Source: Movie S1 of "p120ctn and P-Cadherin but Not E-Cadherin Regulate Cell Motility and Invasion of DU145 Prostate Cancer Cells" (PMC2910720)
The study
The authors use small interfering RNA (siRNA) to lower the levels of adherens junction proteins, including p120-catenin (p120ctn), cadherins and other catenins, in cultured human epithelial cell lines, and test what this does to cell-cell contacts, migration and invasion. Adherens junctions are cadherin-based attachments between neighbouring cells.

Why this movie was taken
It is the control for the migration experiments. DU145 human prostate cancer cells were transfected with a non-targeting control siRNA, so no junction protein is deliberately depleted. Filming began 56 h after transfection. The cells are sparsely plated and unwounded. This is a single panel of phase-contrast microscopy with no fluorescent marker; grey levels show cell outlines and thickness, not any particular protein. One image was taken every 10 min for about 16 h at 37°C and 5% CO2; the printed clock (h:min:s) runs from 00:00:00 to 15:50:00. Scale bar 50 µm.

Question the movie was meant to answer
How do control DU145 cells move over this period, and how are they arranged relative to one another?

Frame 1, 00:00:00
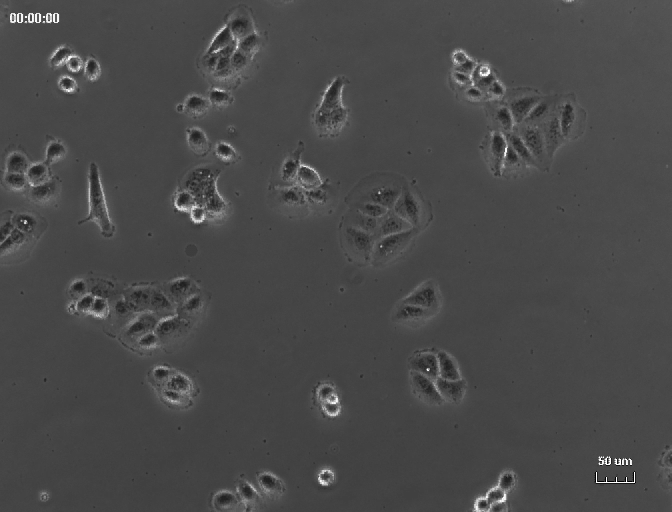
DU145 cells are prostate carcinoma cells that keep much of their epithelial character, so their arrangement reflects a balance between crawling and holding on to neighbours. In epithelial cells generally, cadherins bind across the cell-cell border, p120ctn stabilises them at the membrane, and β- and α-catenin couple them to actin. Crawling depends on actin-driven protrusion at free edges, adhesion to the substrate and myosin contraction. With a non-targeting siRNA the junction proteins should be intact, so this movie sets the baseline: whether cells with free space around them move singly or as groups.

At the start most cells already sit in groups of two to about sixteen. In the flattest islands, cells abut along narrow borders and the outer cells spread thin lamellae onto open substrate, suggesting protrusion is concentrated at free margins. Other groups are compact, with rounded, phase-bright cells that are thicker and less spread. A few cells are alone, including a long tapered one with a side process, a shape that suggests polarity but not yet a direction of travel. The islands could come from division, from cells meeting, or from clumps that were plated together; one frame cannot separate these, and phase contrast cannot show whether cadherin occupies the borders.

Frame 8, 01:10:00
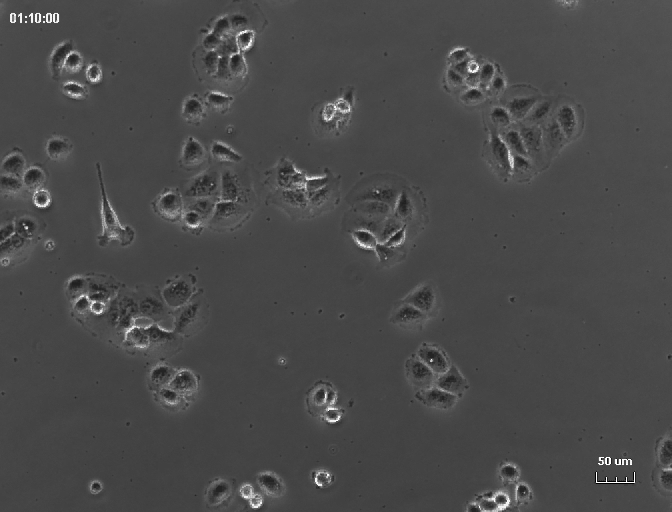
Division is adding cells inside the islands, so part of the clustering seen at the start can now be put down to daughters staying with their neighbours. In the large flat central island, one cell draws in, is a sphere by 00:40, has split by 00:50, and its daughters are already respreading at the island's edge at 01:10. Three smaller groups show the same sequence. Mitotic rounding probably reflects loosened substrate adhesion and raised cortical tension; the daughters remain beside their neighbours, consistent with contacts surviving division, though phase contrast cannot show cadherin.

Islands also reshape without dispersing. The compact clump left of centre flattens within about 40 min into several abutting cells behind a broad lamella, while a gap opens between cells in the lower-left island.

The lone tapered cell now widens into a lamella at its lower end and thins behind, suggesting a front and trailing tail, but it has travelled little so far.

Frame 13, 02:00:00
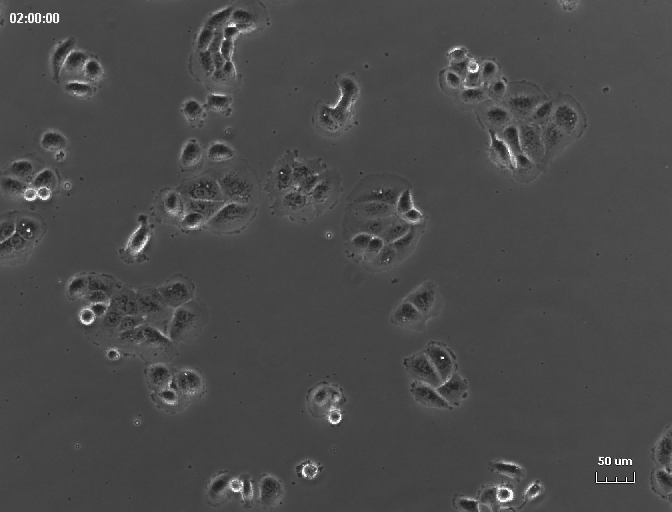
The lone cell completes one crawling step and then rebuilds its shape. Its long tail is gone by 01:20, supporting the front-and-tail reading, and the cell body shifts about 30 µm toward its lamella, mostly by 01:40. Tail recoil this fast probably means rear adhesions gave way under stored tension and myosin pull. The cell rounds but does not divide, then extends protrusions at opposite ends by 02:00, so it seems to have lost one polarity axis and set up another.

Division is the main force reshaping the islands. In the topmost island, two neighbouring edge cells round from 01:10 and both split by 01:40. Their retraction pulls in that whole side and leaves the island a crescent. The central island gains two more daughter pairs, at about 01:30 and 01:50, and these flatten again at its margin by 02:00. A rounded cell in the left-edge group also splits by 01:40, and its daughters stay beside their neighbours.

The gap in the lower-left island narrows by about 01:40, so it was a transient opening rather than dispersal. Tension, protrusion and division therefore remodel these groups without scattering them.

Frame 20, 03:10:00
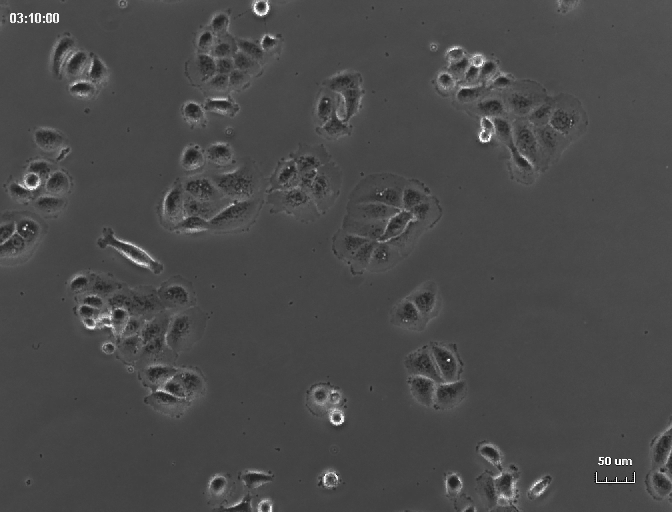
The lone cell repolarises instead of migrating steadily. It loses its 02:00 axis, puts out three or four competing protrusions by 02:40, releases one by 02:50, then stretches between the remaining two, nearly at right angles to before. With both ends apparently anchored, traction probably balances, so the body lengthens with little net travel.

The topmost island first fills out and then opens again. Its four new daughters flatten by 02:30, which restores the outline. By 03:00 another edge cell has rounded up just outside, tied to two neighbours by thin strands, and a fresh bay opens behind it; it is probably entering mitosis. In the central island an interior cell draws in along its borders by 03:10 while the outer margin holds. The small arc-shaped group curls into a near-ring around bare substrate.

Loose groups at the lower edge separate or keep only narrow contacts, so cohesion is not uniform. Cells in the upper-right and lower-left islands split by about 02:40 and 03:00, and their daughters stay alongside neighbours. In the left-edge group the earlier daughters have respread and another cell has rounded.

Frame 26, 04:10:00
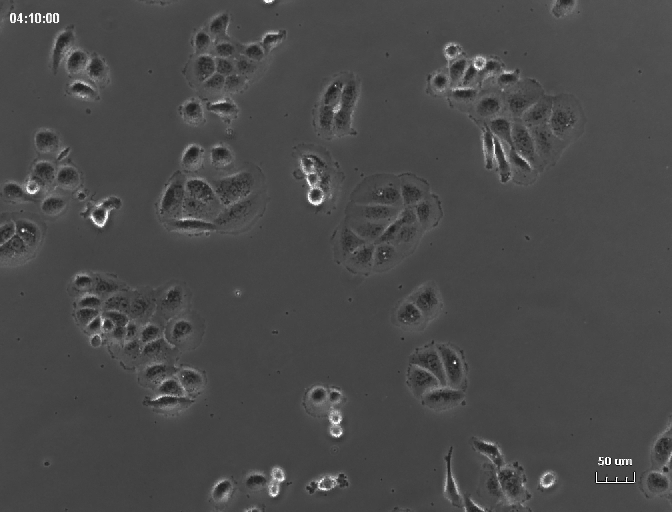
The lone cell now travels by stretch and recoil, adding to the last note: its balanced tug-of-war was a loading phase. Its lower-right end thins to a tail by 03:20, then lets go; by 03:30 the body has snapped about 40 µm toward the other end and rounded. It restretches on a new axis, and by 04:10 its lower end releases too, moving it a shorter step upward, closer to the left-edge group. Adhesions probably fail at whichever end holds less well, so movement is jerky and direction changes each cycle.

Islands tighten instead. The near-ring closes almost to a slit as its four cells pack side by side, consistent with new or extending contacts. In the central island the retracted interior cell narrows by 03:40, then its borders largely reseal by 04:10, so a sheet can repair an internal opening.

In the flat cluster left of the central island, one rounded cell splits by 04:00 and a second, below it, becomes a sphere. Rounded cells in the left-edge group and inside the lower-left island divide at about 03:30, and two in small lower groups by 04:00, their daughters still touching.

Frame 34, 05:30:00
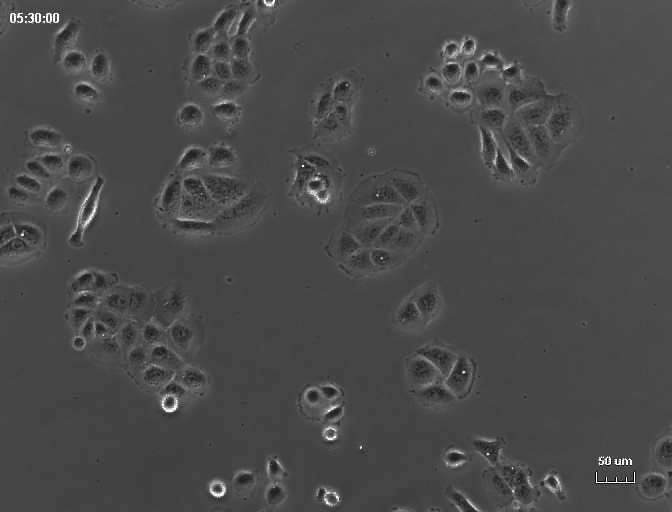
The lone cell has entered another loading phase. It restretches within 10 min of the last release, and by 05:00 three arms pull the body into a triangle. The thin arm on the free side is lost by 05:20, leaving a bipolar cell about 90 µm long with one tip beside the left-edge group. Competing adhesions probably decide which arm survives; contact is possible but not established.

The lower-left island gains cells by merging: the small cluster below it closes the remaining gap by about 04:50, so islands can grow by joining as well as by division. A spread cell at that cluster's margin becomes a sphere by 05:00, probably entering mitosis, yet stays against its neighbours.

In the flat cluster left of the central island, the lower sphere splits by 04:50, confirming mitosis, while the earlier daughters respread. The near-ring's slit has closed.

Cohesion remains uneven: cells at one end of the upper-right island round up and gaps widen between them, while its flat cells stay abutted.

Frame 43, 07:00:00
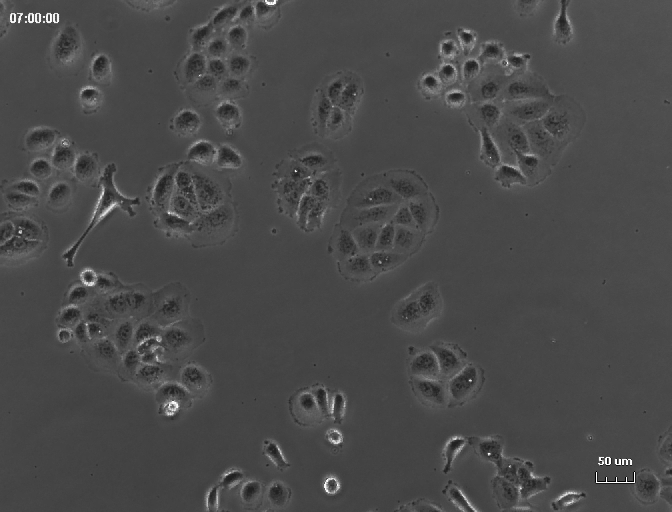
Two neighbours below the central island lose the border between them, the first sign that separate cells here can become one. The line between them stays sharp until 06:30, fades by 06:40 and is hardly detectable by 06:50, while two nuclear regions remain inside one outline. Cell fusion, or late failure to complete an earlier division, would both do this. In the upper-left group, a long cell and a round one also come to share a single outline by about 06:10; fusion or complete overlap are possible.

Mitosis meanwhile proceeds inside a cohesive sheet without breaking it. An interior cell of the lower-left island rounds by 06:00, has divided by 06:30, and its daughters are respreading between the same neighbours at 07:00. The marginal sphere noted at 05:00 divides by 06:20, confirming mitosis. A third cell, at the island's upper tip, has stayed rounded since 06:20.

The lone cell loads again. A side branch forms near its upper end by 06:00 and grows into a two-armed front, while the opposite end thins to a tail; length rises from about 95 to 140 µm without release. Its upper tip now stands clear of the left-edge group, so approach did not lead to joining.

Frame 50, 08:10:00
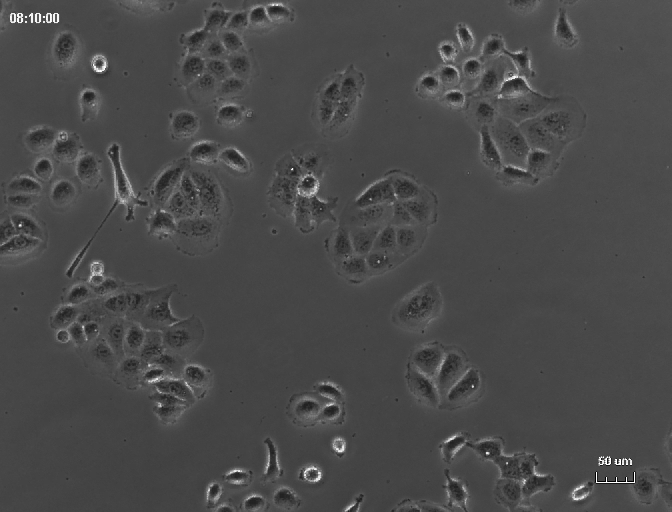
The lone cell keeps loading rather than recoiling, and it does so at both ends. Its upper end advances about 30 µm while its lower tip creeps about 17 µm the opposite way, so the connecting process draws out to a thread and total length reaches about 180 µm. The thread therefore ends in a working attachment, not just a passive rear, and shape alone does not tell which end will yield. One front branch nears the clump left of centre, without clear contact.

Below the central island, the two nuclear regions of the merged pair draw together and form one dark central mass by about 08:00, supporting a single large cell.

In the lower-left island, the rounded cell at the upper tip divides by 07:40, confirming mitosis; its daughters remain rounded beside the island. The bright marginal daughter flattens by 08:00 into elongated cells packed against neighbours. One cell at the right margin pulls its lamella into a concave arc yet keeps its lateral contacts, suggesting contraction of an edge anchored at both ends.

In the flat cluster left of the central island, a cell rounds up by 08:00, as does a lone cell near the upper left; both are probably entering mitosis.

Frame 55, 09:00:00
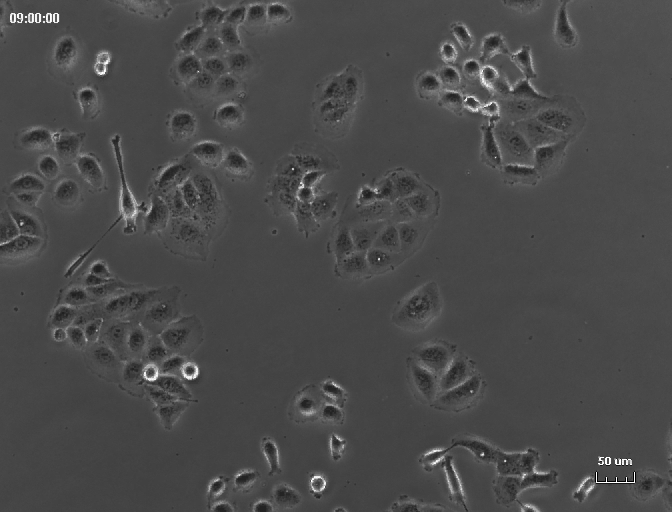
A burst of divisions shows how mitosis strains contacts differently by place. In the central island, an edge cell retracts by 08:20 and has divided by 08:40. Its daughters are respreading against the same neighbours at 09:00, and the flat sheet around them barely shifts. The rounded cell left of that island splits by 08:30, confirming mitosis.

In the upper-right island, one cell divides by 08:30 and another by 09:00, while a third rounds. Their retraction opens gaps, crossed in places by thin strands that may be retraction fibres or residual contacts. Mitosis therefore adds to the uneven cohesion there. The rounded solitary cell near the upper left also divides, its daughters still touching.

In the lower-left island, two new spheres are probably mitotic, the tip daughters flatten, and the concave edge refills, so that contraction was temporary.

The lone cell's tail holds, but its body shifts into the short branch beside the clump. Its main axis now runs between the upper arm and that branch, leaving the tail as a side thread.

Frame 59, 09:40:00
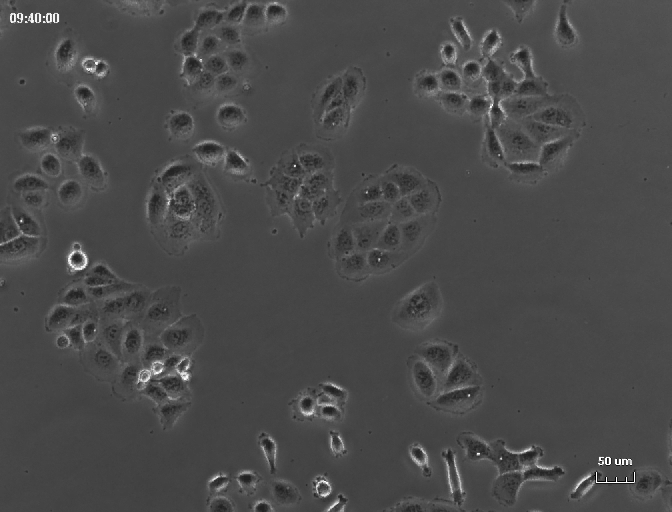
The lone cell rounds up and then releases its stored tension. By 09:10 its body is already swelling into a bright teardrop, and at 09:20 it is nearly spherical, slung between two threads of about 100 µm each. Its short branch beside the clump left of centre has withdrawn without joining. Between 09:20 and 09:30 the upper arm lets go and the body snaps about 60 µm toward the anchorage of the lower thread, which held better. Because rounding began before release, mitotic entry, with weakened adhesions, is a better reading than recoil alone. The sphere comes to rest near the lower-left island.

In that island, the two spheres divide by about 09:20 and 09:40, confirming mitosis, and their daughters stay among neighbours. Respreading daughters narrow the gaps in the upper-right island, so contacts strained by division are largely re-formed. Cells left of the central island likewise close their internal gap.

The clump left of centre rounds its outline and packs its inner cells more tightly, probably by contraction. In the lower-right loose group, one cell loses its thin link and separates, so cohesion remains uneven.

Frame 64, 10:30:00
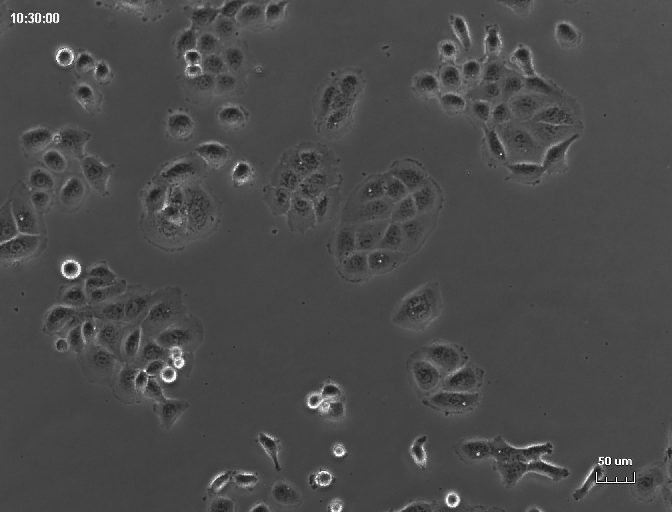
The lone cell is now probably in mitosis: after earlier releases it restretched quickly, but this time it absorbs its bulb and stays a smooth, bright sphere through 10:30. It has not divided, so this remains an inference, but mitotic rounding would explain why its crawling has paused.

The large cell of the upper-left group, which had come to share one outline with its neighbour, pulls in and becomes a sphere by 10:20, so it too is probably entering mitosis.

Division is confirmed elsewhere. A cell at the left margin of the upper-left island rounds by 10:00 and splits by about 10:20, its daughters held against the same neighbours. The rounded cell in the small lower group divides by 10:30. In the lower-left island, one daughter pair flattens while an adjacent cell rounds by 10:00, probably entering mitosis, without scattering the sheet.

Respreading daughters largely close the upper-right island's gaps, supporting contact recovery after division, while the central island barely moves. Beside the clump left of centre, however, one of two touching cells rounds by 10:10 and separates, so rounding can cost a cell a sparse contact.

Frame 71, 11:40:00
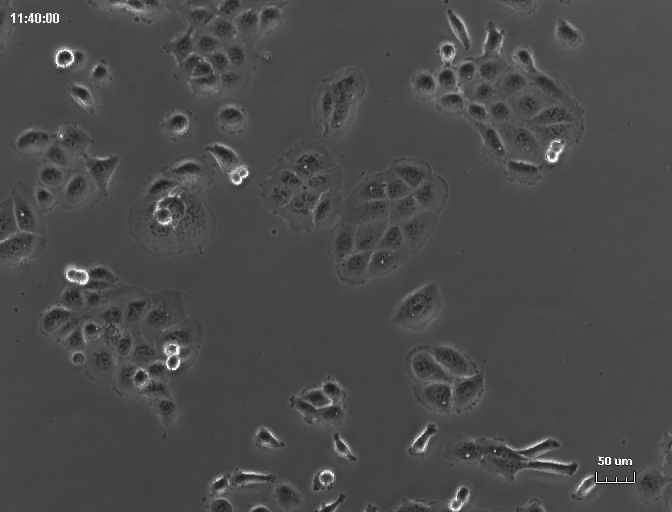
Two groups meet, so islands here grow by joining as well as by division. The flat cluster left of the central island and the central island spread lamellae toward each other until their margins touch at about 11:10, and by 11:40 they share a short continuous border. Their cells keep their places, which suggests the contact forms by protrusion at free edges rather than by migration of either group.

The lone cell was indeed preparing to divide: its sphere splits by about 11:10, nearly two hours after it began to round. By 11:40 its daughters touch each other and lie against the upper tip of the lower-left island, though phase contrast cannot show whether junctions formed.

The separation beside the clump left of centre now looks partly temporary: the rounded cell divides by 11:20, and its daughters meet the tip of the former neighbour, which has stretched toward them. In the upper-right island, a marginal spindle-shaped cell rounds by 11:20 and divides by 11:40, while the sheet holds.

The four-cell group below the central island re-packs without opening. Inside the clump, one cell becomes rounded and sharply outlined from about 11:00; mitosis, extrusion or engulfment by a neighbour are all possible.

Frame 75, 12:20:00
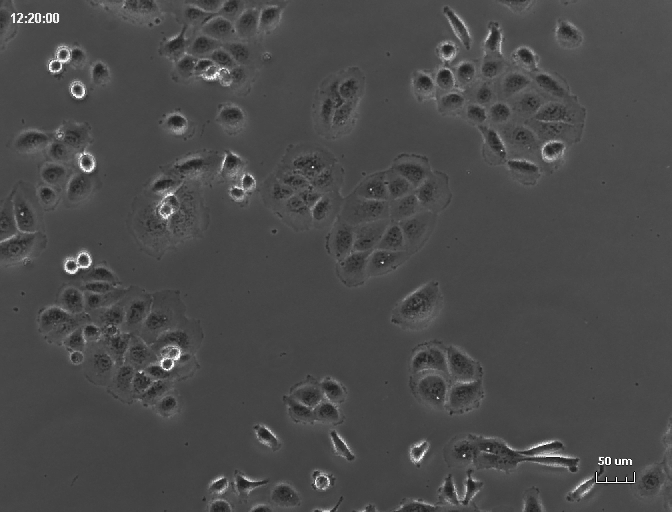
Mitosis now exposes how loosely some sparse cells are held. The lone cell's daughters become two distinct spheres by 12:10, still touching each other but slightly clear of the lower-left island. Their earlier position against its tip was therefore proximity, not a demonstrated attachment.

The large upper-left cell, a sphere about 27 µm across against 22–24 µm for many others here, divides in two by 11:50 after about 90 min rounded. Its daughters are briefly irregular, probably from cortical blebbing during cytokinesis, then smooth. The spindle-shaped cell nearby rounds by 12:10. At the left-edge group, the triangular cell rounds by 12:00, trailing a thin strand to its neighbour, yet stays beside the group. A cell in the upper-left island rounds and appears to split by 12:20 without scattering its neighbours.

In the upper-right island, the presumed daughter pair now shows one clear outline: overlap during respreading or failed cytokinesis could explain this. Inside the clump left of centre, the rounded body turns bright and irregular but no separate daughters are clear yet, so division, extrusion and engulfment all stay open. The four-cell group keeps re-packing while its shared borders stay closed.

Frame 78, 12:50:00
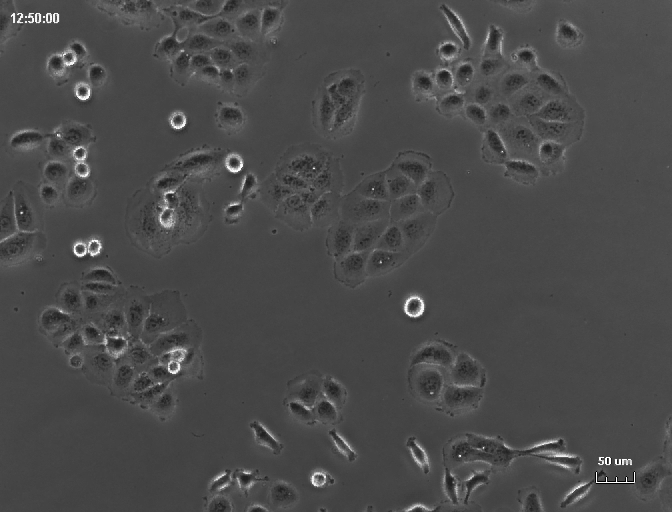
Rounding leads to different outcomes here, depending on how each cell is held. In the left-edge group, the rounded cell elongates by 12:30 and has split by 12:40. Its daughters stay between the same neighbours, as in earlier island divisions. The large cell below the central island, formed when two neighbours lost their border, withdraws its margins and is a smooth sphere about 29 µm across by 12:50, probably entering mitosis. If spheres are compared as volumes, that is nearly twice many other rounded cells here, as a merged cell should be. A small spindle near the lower edge also rounds at 12:30 but restretches within 20 min, so brief rounding alone can be contraction.

Sparse contacts loosen again. Beside the clump left of centre, the stretched neighbour becomes a sphere, while the adjacent daughters respread and move apart, apparently linked only by a thin process. The former lone cell's daughters remain rounded together and shift about 20 µm away from the lower-left island, perhaps because they are weakly attached.

Inside the clump, two bodies are now clear, favouring division, though neighbour overlap remains possible. Upper-left island daughters flatten back into their sheet, and a cell inside the lower-left island rounds by 12:50.

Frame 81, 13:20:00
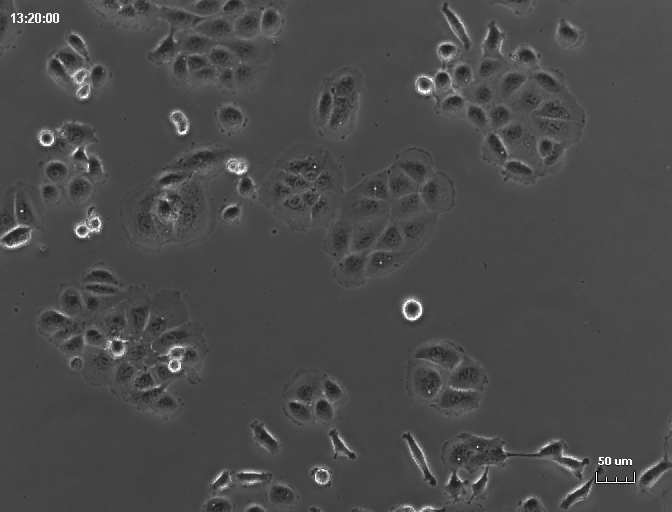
Several rounded cells now complete mitosis, confirming what had been inferred from their shape. The sphere beside the clump left of centre splits by 13:00, and the one in the upper-left group by 13:10. Both daughter pairs turn irregular, probably from cortical blebbing, then compact beside neighbours. A solitary sphere nearby is hourglass-shaped at 13:20, probably in cytokinesis, while the large one below the central island is still round.

Thin links can break or hold. The daughters beside the clump lose theirs and round apart. At the left-edge group, a tapered cell tethered by a strand rounds by 13:10 as its body shifts about 25 µm toward the group, as though the strand held under tension. That group's new daughters respread between their neighbours.

In the left-margin trio, one cell rounds without leaving the others, and the upper-right island's edge gains a sphere; both are probably entering mitosis. The upper-right pair again looks like two cells, favouring overlap over failed cytokinesis.

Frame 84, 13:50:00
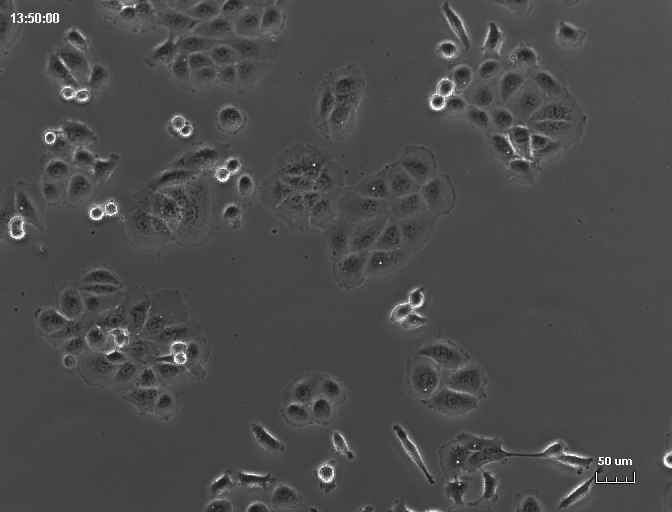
The large cell below the central island divides abnormally, confirming mitosis but not a normal two-way split. Its sphere becomes three bright bodies by 13:30, which begin spreading by 13:50 while still touching. This is probably a tripolar division. Two cells lost their border to form this one, and a cell that carries four centrosomes into mitosis often builds a spindle with more than two poles, sometimes three (PMC10413984). Such daughters often inherit unbalanced chromosome sets, but phase contrast shows neither chromosomes nor centrosomes. The merged cell has nevertheless founded a group of three.

Two-way divisions continue. The hourglass cell resolves into paired daughters by 13:30, and the rounded cell inside the lower-left island splits by about 13:40 among its neighbours. At the upper-right island's edge, a neighbour of the sphere also rounds by 13:50, so two bright cells now sit side by side, neither yet divided. The rounded cell of the left-margin trio is indented at 13:50, possibly starting cytokinesis.

The former lone cell's daughters shift about 30 µm further from the lower-left island, still rounded and paired, which fits weak substrate attachment better than crawling. Inside the clump left of centre, cells flatten and a clear border appears, without dispersal.

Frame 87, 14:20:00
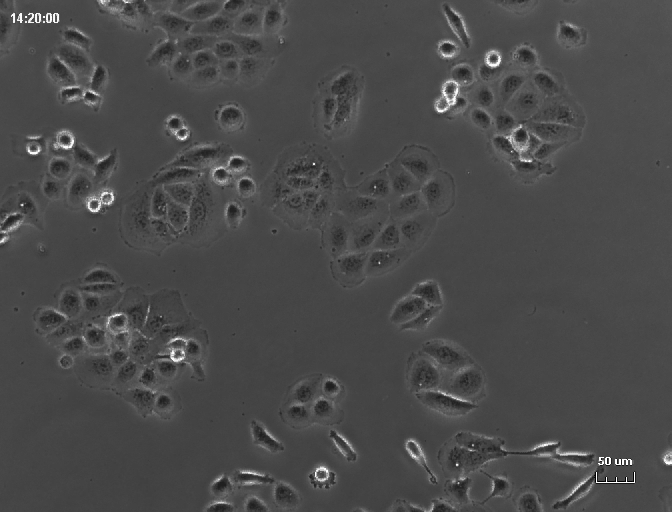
Post-mitotic cells re-adhere quickly, and what they hold next decides whether they form a group. The three bodies below the central island flatten within 30 min into similar-sized cells abutting along narrow borders. This supports a three-way division with viable early daughters, though their chromosome content stays unknown. The left-margin trio's dividing cell splits by 14:00, and its daughters elongate beside their neighbours. Inside the clump left of centre, sharply bordered polygonal cells now fit tightly together, making extrusion or engulfment unlikely.

At the left-edge group, a spread cell rounds by 14:10, probably entering mitosis. The small sphere beside it shifts about 20 µm outward and by 14:10 lies against a thin flat body with its own lamella, so it has probably divided, with one daughter respreading first. The former lone cell's daughters, still rounded, now lie close beside this group, without demonstrated attachment.

A cell inside the lower-left island and another at the upper-right island's top margin also become spheres by 14:10, probably entering mitosis. Of the two rounded neighbours at that island's inner edge, one is drawing out by 14:20, probably starting to divide. Near the lower edge, a long spindle recoils at one end while the other stays anchored.

